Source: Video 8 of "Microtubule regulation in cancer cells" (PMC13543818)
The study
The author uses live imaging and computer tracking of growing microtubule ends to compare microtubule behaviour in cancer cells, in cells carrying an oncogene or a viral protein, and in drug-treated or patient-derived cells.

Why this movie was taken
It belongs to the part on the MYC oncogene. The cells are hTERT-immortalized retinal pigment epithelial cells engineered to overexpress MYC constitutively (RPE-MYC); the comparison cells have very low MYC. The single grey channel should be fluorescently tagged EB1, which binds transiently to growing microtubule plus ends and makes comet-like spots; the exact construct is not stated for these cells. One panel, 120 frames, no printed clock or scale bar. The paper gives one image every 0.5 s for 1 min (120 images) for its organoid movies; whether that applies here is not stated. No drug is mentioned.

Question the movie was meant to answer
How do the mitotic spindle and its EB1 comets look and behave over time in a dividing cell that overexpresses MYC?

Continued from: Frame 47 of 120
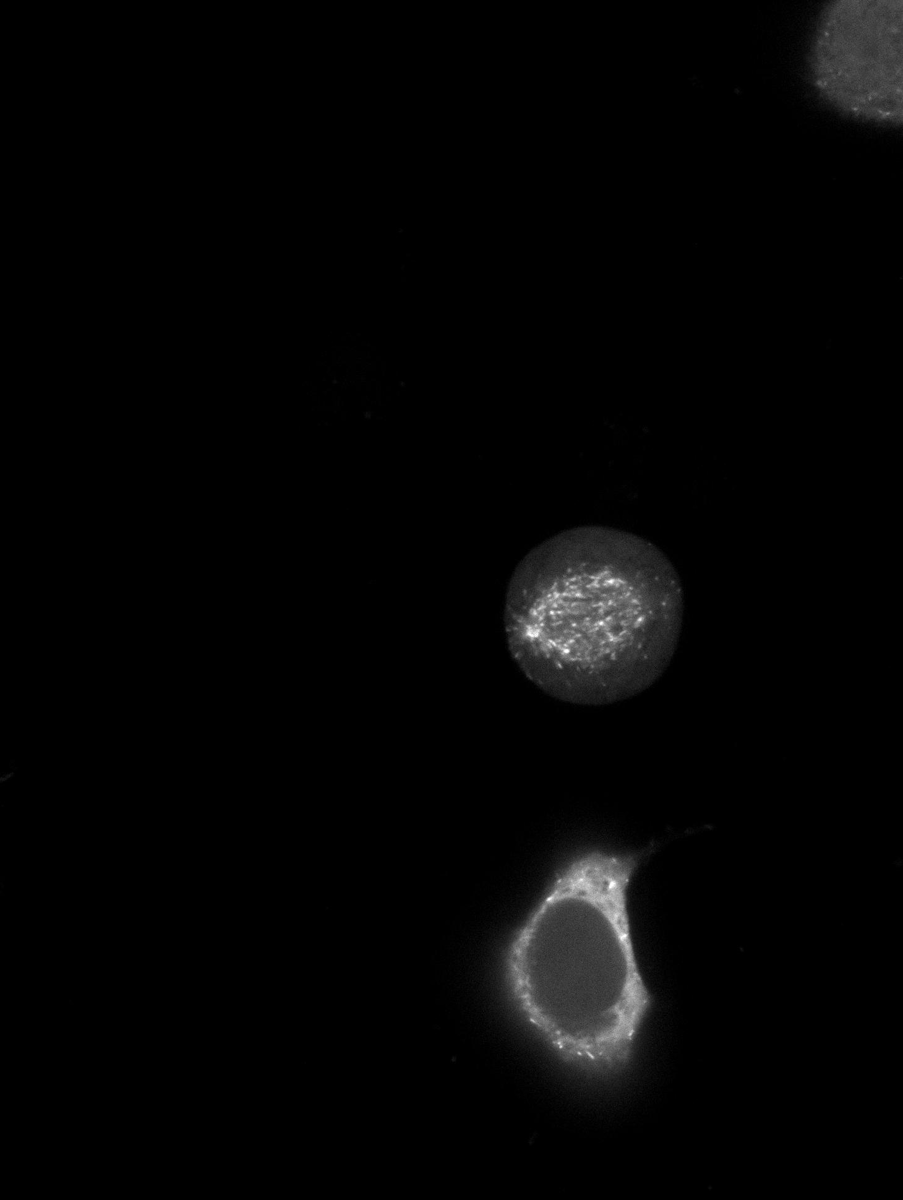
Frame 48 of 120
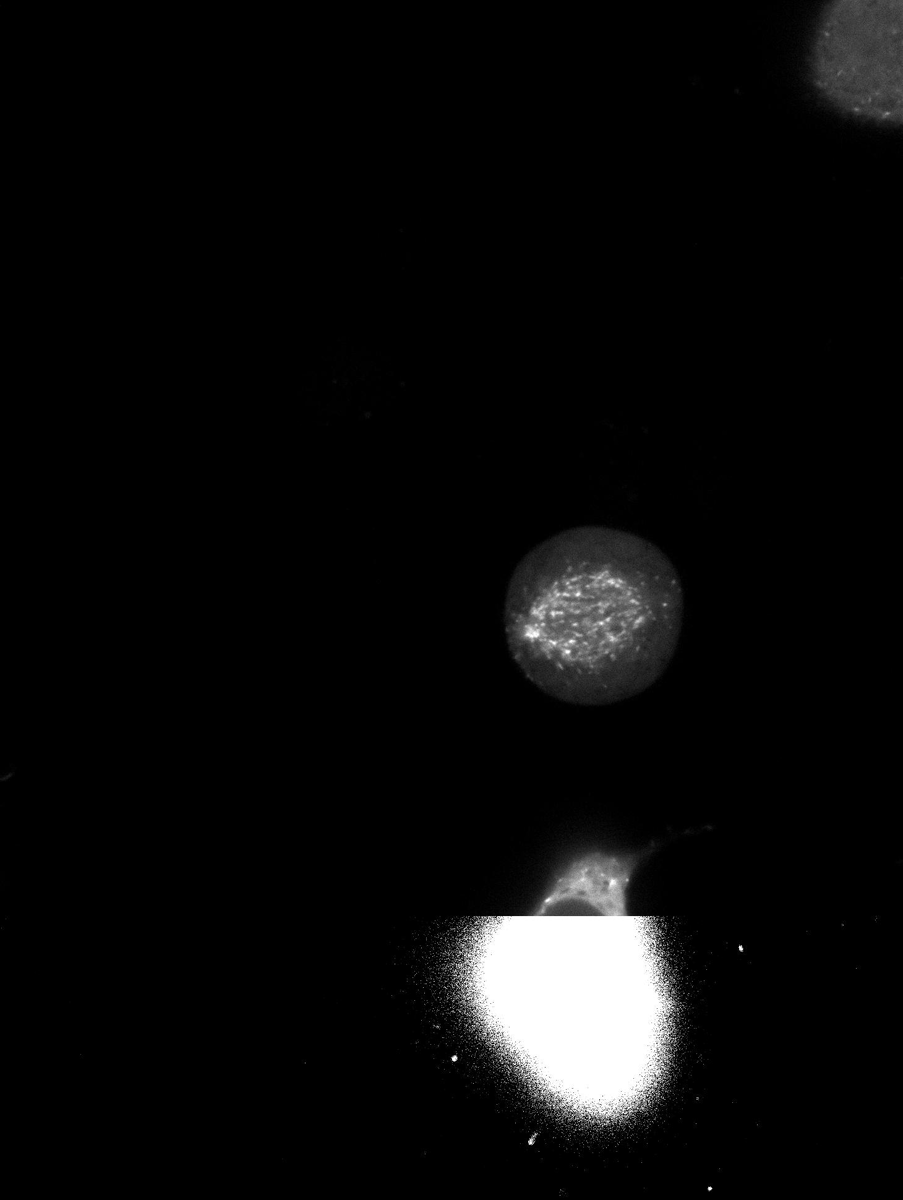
The spindle continues its steady microtubule renewal through this single step, with no change of state. The near pole keeps its compact EB1 core beside the cortex, comets still fan around it, and a few remain between the far end and the cell edge. Within the spindle the short streaks rearrange slightly along the same axis, as expected if each growing end advances a little and EB1 follows the fresh tubulin. The halves neither separate nor elongate.

The interphase neighbour has not suddenly gained EB1 or burst. Its apparent flare begins at a straight line across nucleus and cytoplasm and extends into empty background, so this is a display or readout fault. Above the line, cytoplasmic EB1 and the nuclear edge are unchanged. The bright spot between nucleus and thin process persists but shifts slightly toward the process again, so it is more likely growing ends than a centrosome. Comets below the line cannot be read in this frame.

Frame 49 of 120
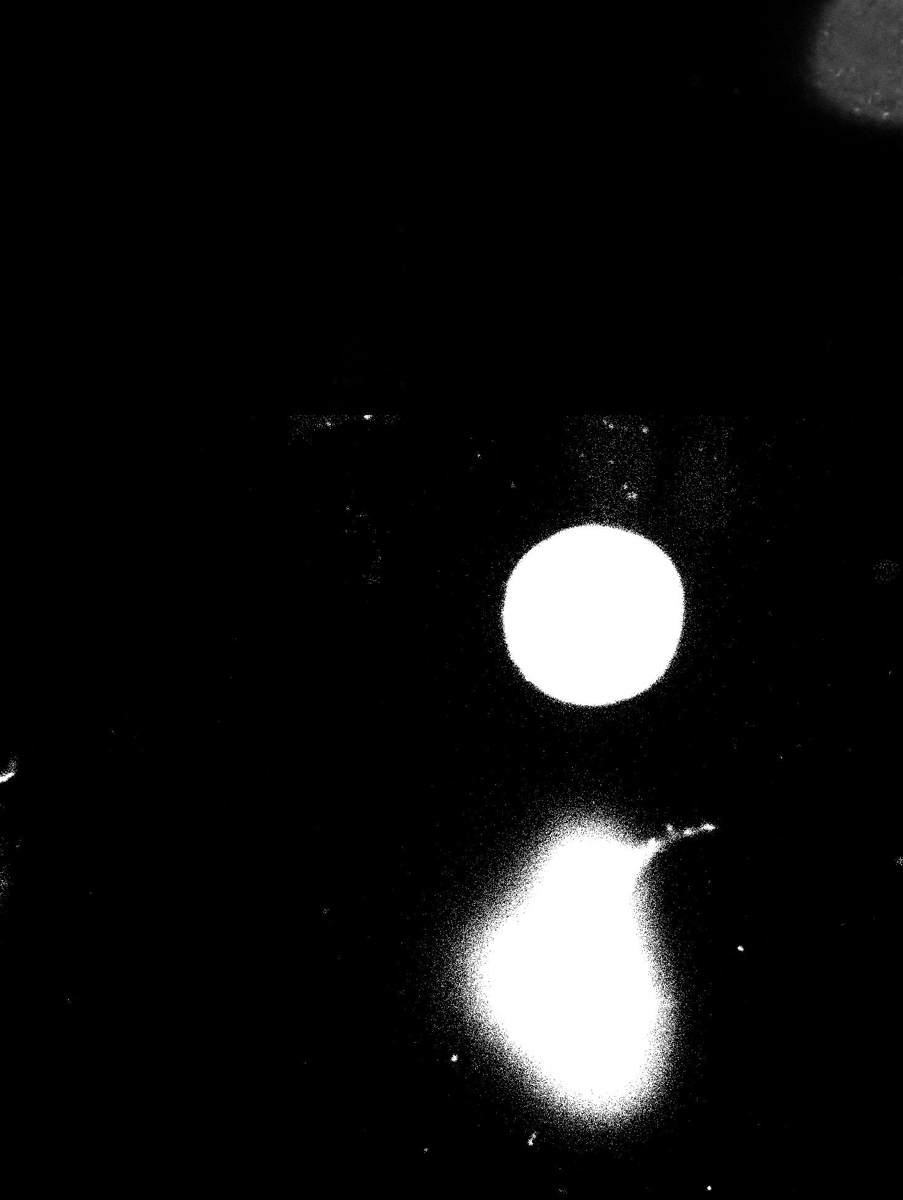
The mitotic cell has probably not changed state, but its spindle cannot be read in this frame. The same display or readout fault now starts higher up and saturates both central cells, while the cell at the field edge, above the line, keeps its normal EB1 level and comets. A real EB1 surge would not begin at a straight line or lift the empty background with it.

What survives is cell shape. The mitotic cell stays round, in the same place and with no furrow or elongation, as expected of the stiff, rounded cortex that mitotic cells generally have. Spindle form, pole focus and comet growth must wait for the next readable frame.

The exaggerated contrast also shows that the interphase neighbour's thin process is still attached and carries tagged EB1 in a beaded line along its length. Those beads could be comets or small swellings of cytoplasm, and one saturated frame cannot separate them.

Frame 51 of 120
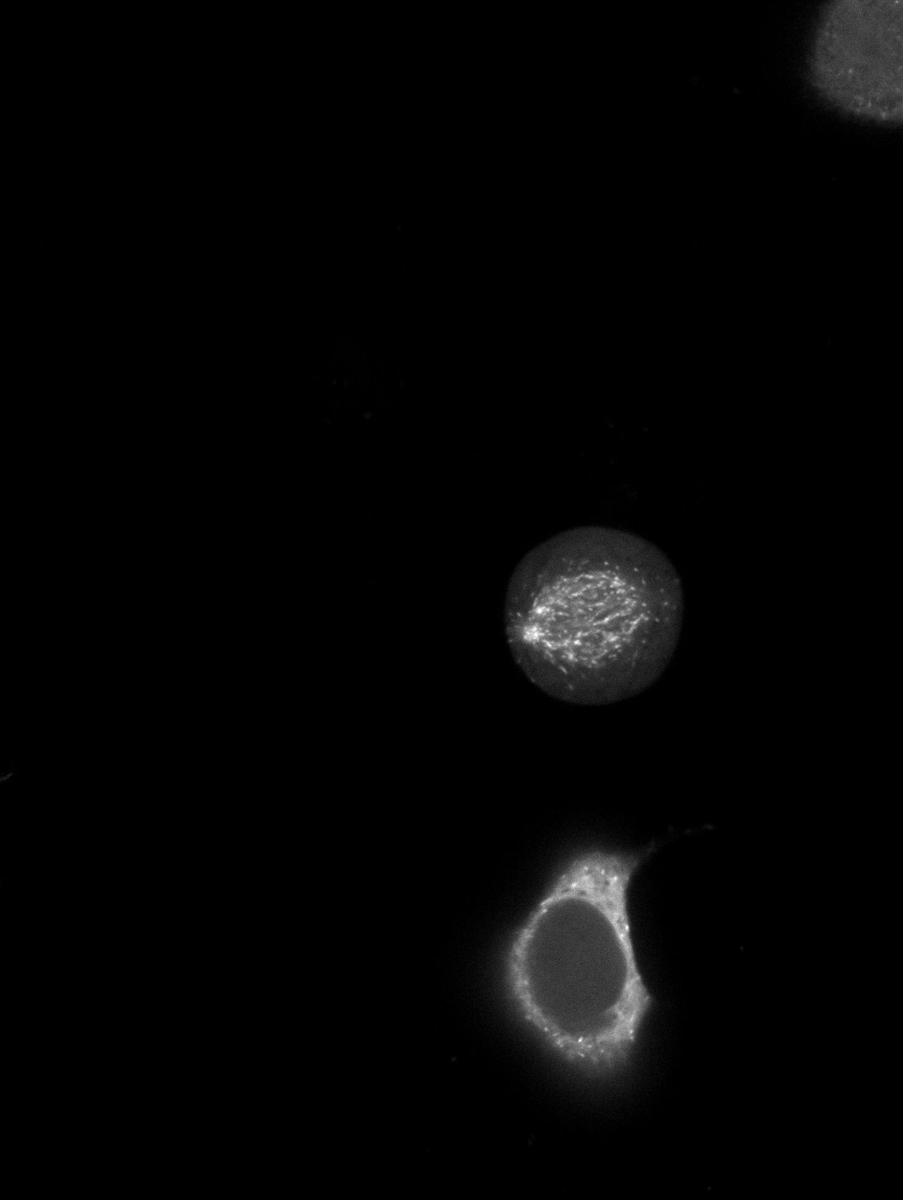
The spindle came through the unreadable frames intact and is still at steady state, which confirms that the flare was a display fault and not an EB1 surge. The near pole again has its compact EB1 focus beside the same stretch of cortex, with a smaller bright cluster just inside it. That cluster is probably several young ends growing close together, since one frame cannot show a second organizing centre. Short comets still lie along the pole-to-pole axis, whose tilt is unchanged since the last readable frame, and astral ones persist near the cortex on both sides. The halves have not separated, so anaphase has not begun visibly.

The interphase neighbour also regains its earlier EB1 level, intact nucleus and marginal comets. Its bright spot is now smaller and has advanced toward the thin process at about the pace of a growing comet, so it marks growing ends and not a fixed centrosome. The process itself is very faint, and the beads along it have kept nearly the same positions, which leans toward small swellings of cytoplasm rather than advancing comets.

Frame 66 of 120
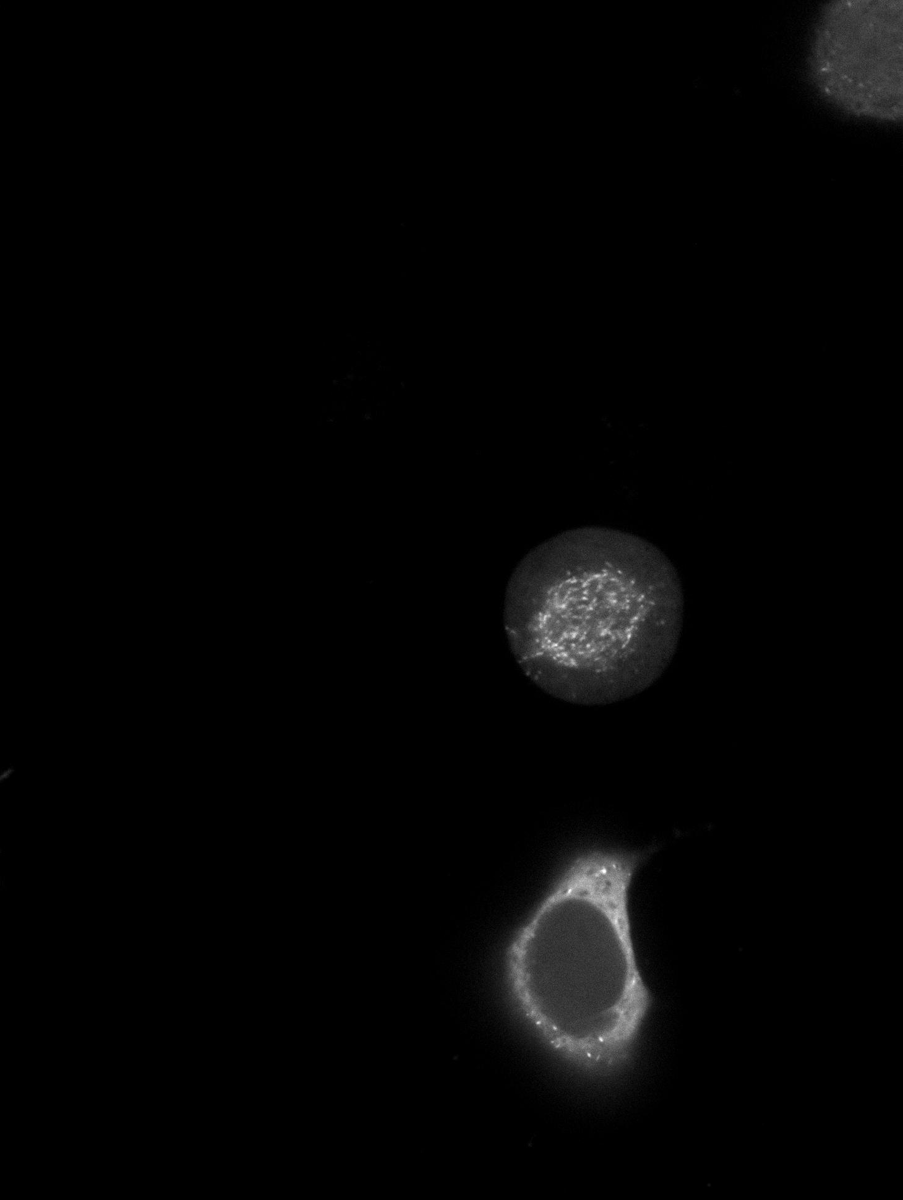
The spindle rolls strongly, and its near pole slips out of the imaged section again. Its axis turns by about 13 degrees, mostly in the first two-thirds of the interval, and carries the near pole along the cortex toward the interphase neighbour. The compact EB1 core loosens as this happens and is gone by the end, leaving a few short streaks converging near the cortex. The spindle body looks rounder and its aligned dashes give way to denser dots, as expected if growing ends are now cut more obliquely.

During the turn, astral comets grow from the near pole's side out to the cortex facing the neighbour, the side toward which the pole moves. Dynein pulling on astral ends could produce this, but pushing elsewhere or chance timing could too. The neighbour does not turn and its comets are no sharper on the whole, so shared focus drift does not explain the change.

The round cell shows no anaphase elongation. In the neighbour's process the outer bead stays put and the inner one creeps several times slower than a comet, which further weakens the comet reading.

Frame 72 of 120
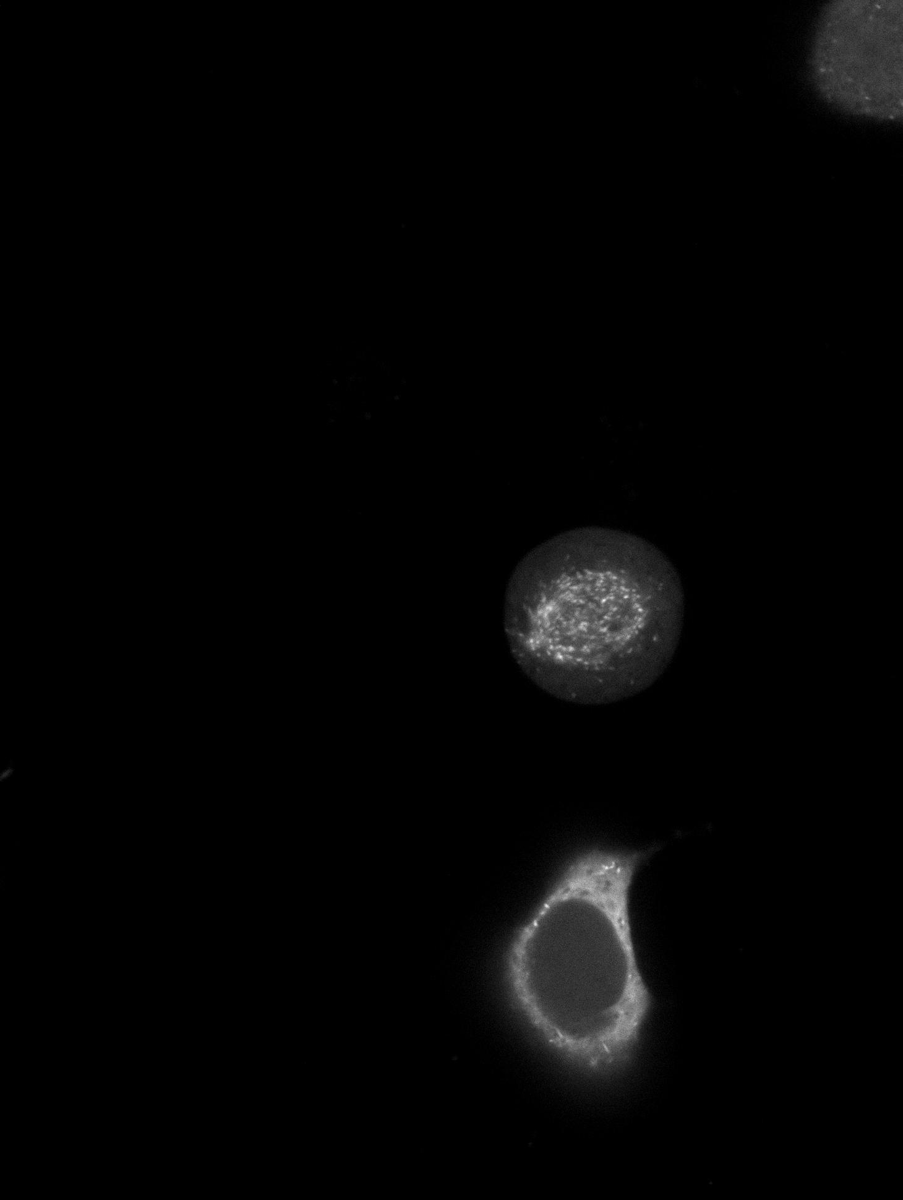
The spindle rolls back, and its near pole begins to return to the imaged section. The axis turns by about 6 degrees the opposite way, so the spindle is rocking rather than turning steadily in one direction. EB1 comets beside the same stretch of cortex gather into a brighter, loose fan by the end, without yet rebuilding the compact core. The coincidence of the turn with the pole's return suggests that the rocking also tips the pole in and out of the plane, though focus drift or new ends starting near the pole could contribute. Growing ends still fill the spindle, a few astral comets lie near the cortex on several sides, and nothing elongates or separates, so there is still no visible anaphase.

In the interphase neighbour, a small spot near the thin process gives way to several short streaks that line up in the same area, as expected of closely spaced growing ends. Comets also appear along the margin beside the nucleus, while the nucleus and outline stay put.

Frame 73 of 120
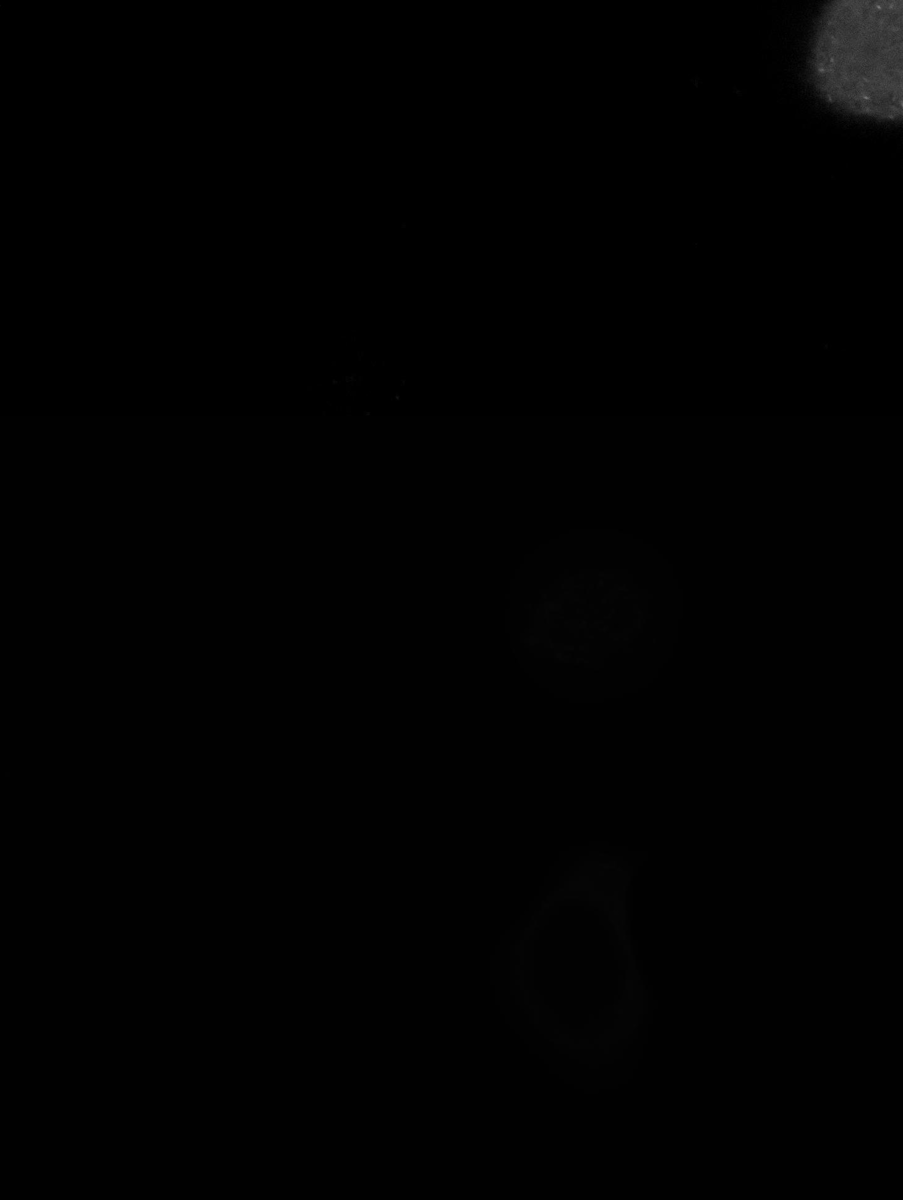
The mitotic cell has almost certainly not lost its spindle or its EB1. Both central cells drop to near darkness below a straight line that also crosses empty background, while the field-edge cell above it keeps its normal EB1 level and comets, so this is another incomplete image. Real spindle disassembly would release EB1 into the cytoplasm and leave the cell diffusely bright, and it could not dim a separate interphase cell in the same step.

The faint trace that remains still shows a round mitotic cell, a comet-filled spindle brightest at the near pole, and a neighbour with an intact, darker nucleus. The trace is too coarse to show whether single ends kept growing or to test whether the spindle is still rolling back. Pole recovery and any anaphase onset must be judged from the next complete frame.

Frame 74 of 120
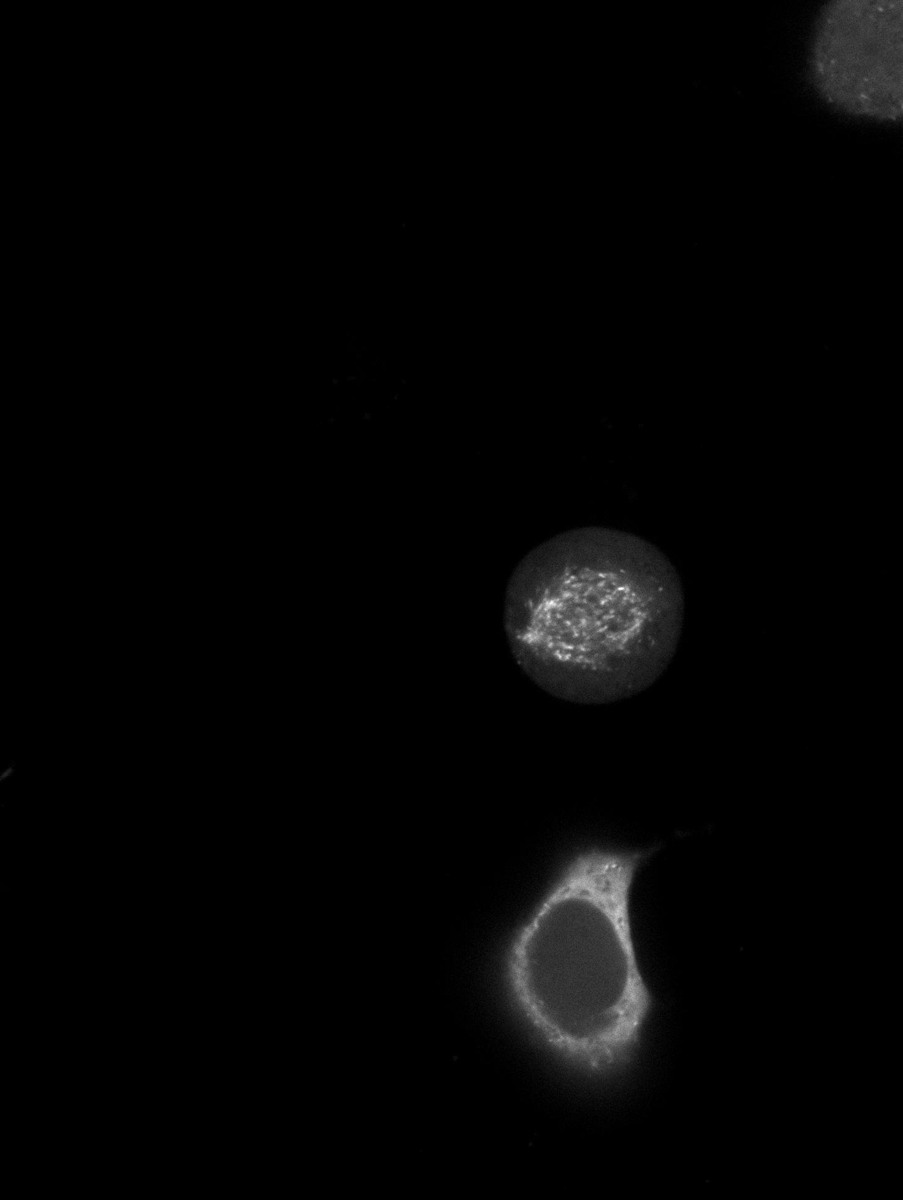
The mitotic spindle is intact and still growing at steady state, confirming that the darkness one frame ago was an incomplete image and not a loss of EB1 or microtubules. Growing ends again fill the spindle as short dashes and dots. At the near pole they converge on a small, bright but loose cluster close to the cortex, so the pole's partial return holds without a compact core yet. The axis is about 4 degrees flatter than in the last complete frame, so the spindle is still rolling back while the pole reappears. A few astral comets lie near the cell edge, and the cell stays round with no sign of anaphase.

The interphase neighbour keeps its intact nucleus and cytoplasmic EB1 level. Two or three short streaks persist near the thin process, beside small round dark patches in the cytoplasm. These are probably vesicles or other organelles that exclude soluble EB1, not regions emptied of microtubules, although unlabelled organelles cannot be identified here.

